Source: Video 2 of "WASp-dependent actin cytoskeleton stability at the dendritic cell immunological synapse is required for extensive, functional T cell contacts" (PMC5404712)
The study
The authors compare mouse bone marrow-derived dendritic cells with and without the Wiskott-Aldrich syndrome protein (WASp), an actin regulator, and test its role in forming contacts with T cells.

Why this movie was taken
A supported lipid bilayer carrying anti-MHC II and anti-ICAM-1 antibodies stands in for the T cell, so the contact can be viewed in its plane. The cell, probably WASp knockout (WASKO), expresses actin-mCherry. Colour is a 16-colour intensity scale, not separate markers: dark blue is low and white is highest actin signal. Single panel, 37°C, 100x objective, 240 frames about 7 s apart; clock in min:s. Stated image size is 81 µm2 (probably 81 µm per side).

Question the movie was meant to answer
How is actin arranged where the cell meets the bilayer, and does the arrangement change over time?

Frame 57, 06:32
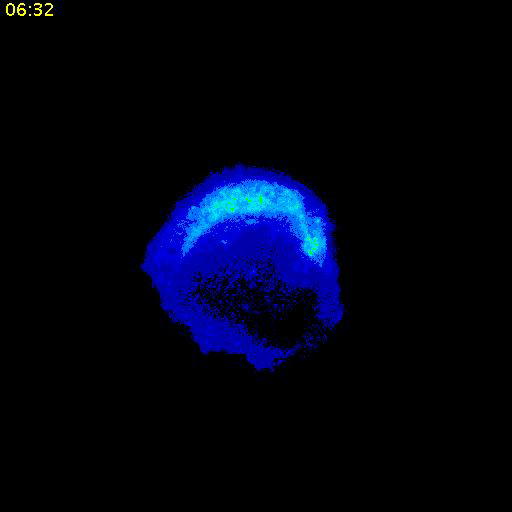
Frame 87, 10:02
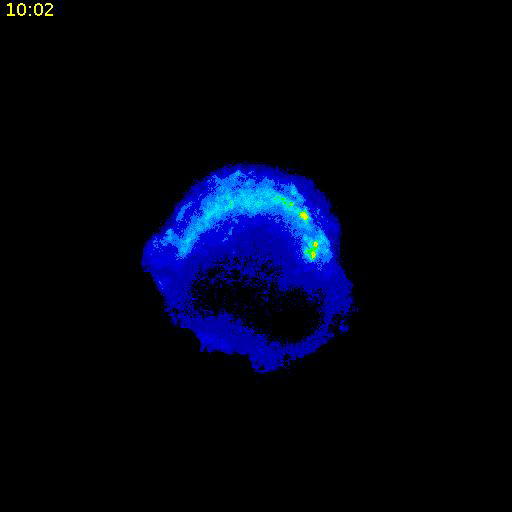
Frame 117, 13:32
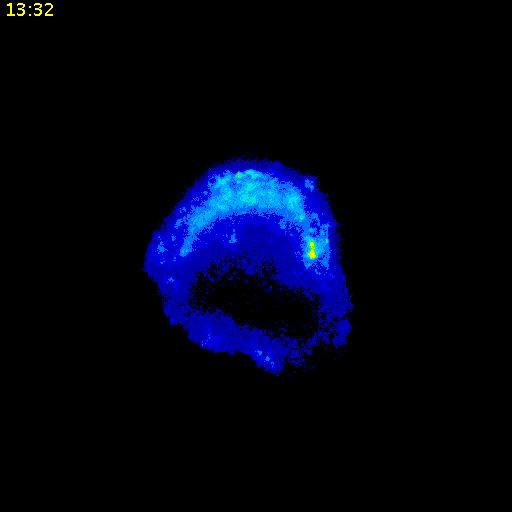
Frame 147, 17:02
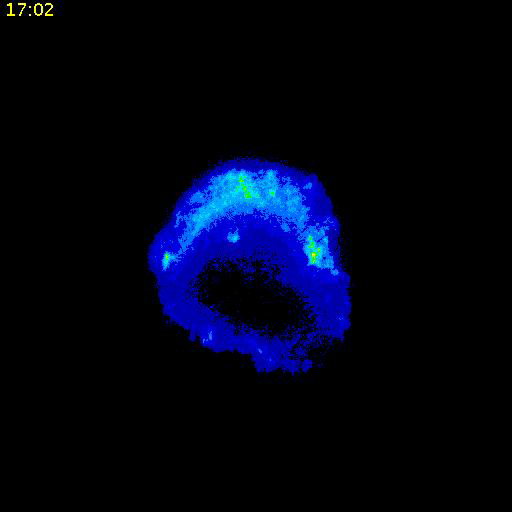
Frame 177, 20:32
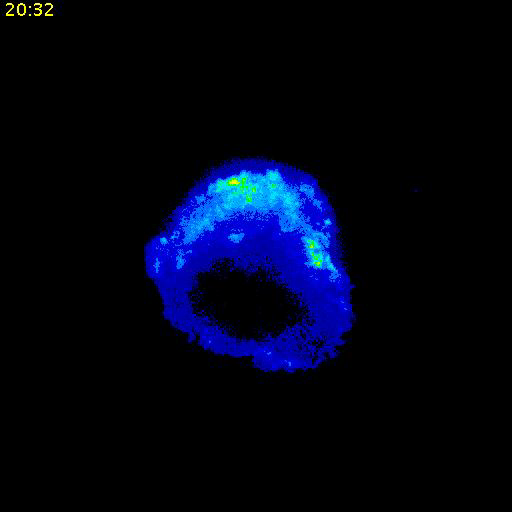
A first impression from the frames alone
One interior actin site may persist for about 23 min between the arc and the actin-poor zone. The notes describe a faint punctum (04:40-06:32), a short streak (from about 10:02), a compact focus (17:02-20:32) and a spread patch (24:02-27:53) as partly separate foci. Across the close-ups they occupy almost one place, drifting only about 2 µm in total by my rough estimate, while growing from a point to a small crescent. The arc outside it is extensively remodelled over the same time. It lies on the axis from the actin-poor zone to the arc. If that zone is the nucleus (a guess), this is where a centrosome/Golgi-associated or central actin pool might sit. A podosome-like adhesion or a ventral membrane fold could look the same. The punctum at 00:00-02:06 lies about 3 µm away, so I do not link it with confidence. If WASp is absent, a focus this durable would need another nucleator.

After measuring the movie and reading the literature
A lasting actin spot assembles, then spreads
In one dendritic cell, probably lacking the actin regulator WASp, faint inner actin spots draw together at about 11-12 minutes into a patch that stays in place for about 12 minutes and then spreads, so the claimed single 23-minute site is only partly supported.

The reader proposed that one interior actin site persists for about 23 minutes between the bright arc and the actin-poor zone of a dendritic cell on a bilayer carrying anti-MHC II and anti-ICAM-1, probably the WASp knockout cell. This is one site in one cell. No test of its identity can be run here: there is one channel, one plane and an inferred genotype.

The patch is real, but "one site for 23 minutes" is a choice of linking: only 2 of 9 tracking settings give one track from the early punctum to the late patch. Three phases fit better. From about 04:05 a faint punctum flickers in and out, below threshold in 18 of 60 single frames, and is no stronger than 30-54% of control tracks. Around 11-12 minutes it and a nearby weak focus draw together, from 1.6 to 1.0 µm, into a lumpy streak. Heavier smoothing weakens this and sub-peaks return later, so true fusion is not proven. From 11:12 to 23:41 one patch is continuously present. Only 14:28-20:25 is exceptional: strong, steady to about 0.2 µm, matched by 4.7% of controls. Afterwards the area grows to nearly 6 µm2 while the peak falls into a lumpy band; general brightening may add to the late growth. Total drift of 1.7 µm agrees with the reader. A link to the first punctum is not supported.

Durability is not special. Foci nearer the edge of the same cell last up to 210 frames, and the other 28-minute bilayer cell, probably wild type, has interior foci lasting 99 and 153 frames. A long-lived focus is therefore no sign of WASp loss.

What it is remains untested. My best guess is an irregular actin cluster near the contact, as the authors count in a minority of WASp-null cells: it is larger than their podosome cores, and its lumpy origin and spreading fit a centrosome poorly. A central actin pool by the nucleus is possible; in confined dendritic cells such a pool still forms in some Wasp-/- cells, so another nucleator would not be a surprise, and B cell inner foci use N-WASP. Third, one fixed WASp-null cell in the paper's own figure has an interior actin dot over its MHC II centre.

The paper shows clusters in fixed cells and follows none over time; its supplement adds nothing on this. What is new is one time course in one cell. Labels for centrosome, nucleus, MHC II and vinculin, with z-stacks in many cells, would settle it.

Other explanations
(a) Centrosome/Golgi-associated or central actin pool by the nucleus: about 20%. For: one dominant focus 3-3.8 µm from the dark zone's edge in most frames sampled after 91, between dark zone and arc; a central F-actin pool between nucleus and front exists in confined migrating dendritic cells and in part of Wasp-/- cells. Against: lumpy origin and later spreading; dark-zone centroid x went 257 to 244 px (frames 91-211) while the site went 225 to 232; the dark zone is not shown to be nucleus; no confinement under agarose.
(b) Actin at the central MHC II cluster: about 15%. For: in Fig. 4A, WASKO 60 min, 1 of the 2 cells in view has a single interior actin dot overlapping the MHC II centre. Against: the dot is compact, in one fixed cell; MHC II is not imaged here.
(c) Ventral membrane fold, vesicle or endosomal actin: about 10%. Not testable here.
(d) Focus or display effect: about 5% for the main phase. The faint punctum's onset (frame 33-36) follows the 27-31 dip and may be a refocus. Against it for the main phase: arc sharpness index 0.43-0.45 over frames 91-166 and total signal 46.7k to 48.3k over frames 91-166. Total signal does rise to 57.1k at the end, so part of the late area gain at a fixed level may be general brightening.
(e) Podosome: about 5%. Unlikely on size and shape; without vinculin not excluded.

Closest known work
Nearest: PMC12307229 (opened, passages): central F-actin pool between nucleus and front in confined dendritic cells, driven through DOCK8/Cdc42; the number of Wasp-/- cells with the pool is reduced to 55%. Same: interior actin accumulation that does not strictly need WASp. Differs: migration under confinement, no synapse.
PMC5404712 (source, opened): same cells and bilayer; clusters in fixed WASKO cells, no lifetime or history.
PMC10715734 (opened, passages): B cell inner F-actin foci, N-WASP not WASP; centripetally moving, B cells.
PMC6917489 (opened, passages): B cell synaptic foci, most under 5 s.
PMC4802043 (opened, passages): centrosomal Arp2/3-dependent F-actin in B lymphocytes, falls on activation; here signal rises.
PMC13220446 (opened, passages): actomyosin rings around CD40 at dendritic cell synapses; no lasting single focus in passages returned.
Left as new: only the time course of one such patch in one cell.

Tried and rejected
Fusion of two foci as a firm claim: weakened by heavier smoothing and by the reappearance of sub-peaks. One 23 min track: only with the loosest gate. Registration to the dark zone: segmentation unstable before frame 91 and in some later frames. Whole-cell registration: centroid shift mostly follows spreading, so raw coordinates kept. Link to the first punctum at (232,258): no signal on the path at frames 15-27. The random-start null drifts onto bright arc and edge features and is conservative; read beside the matched-maxima null.

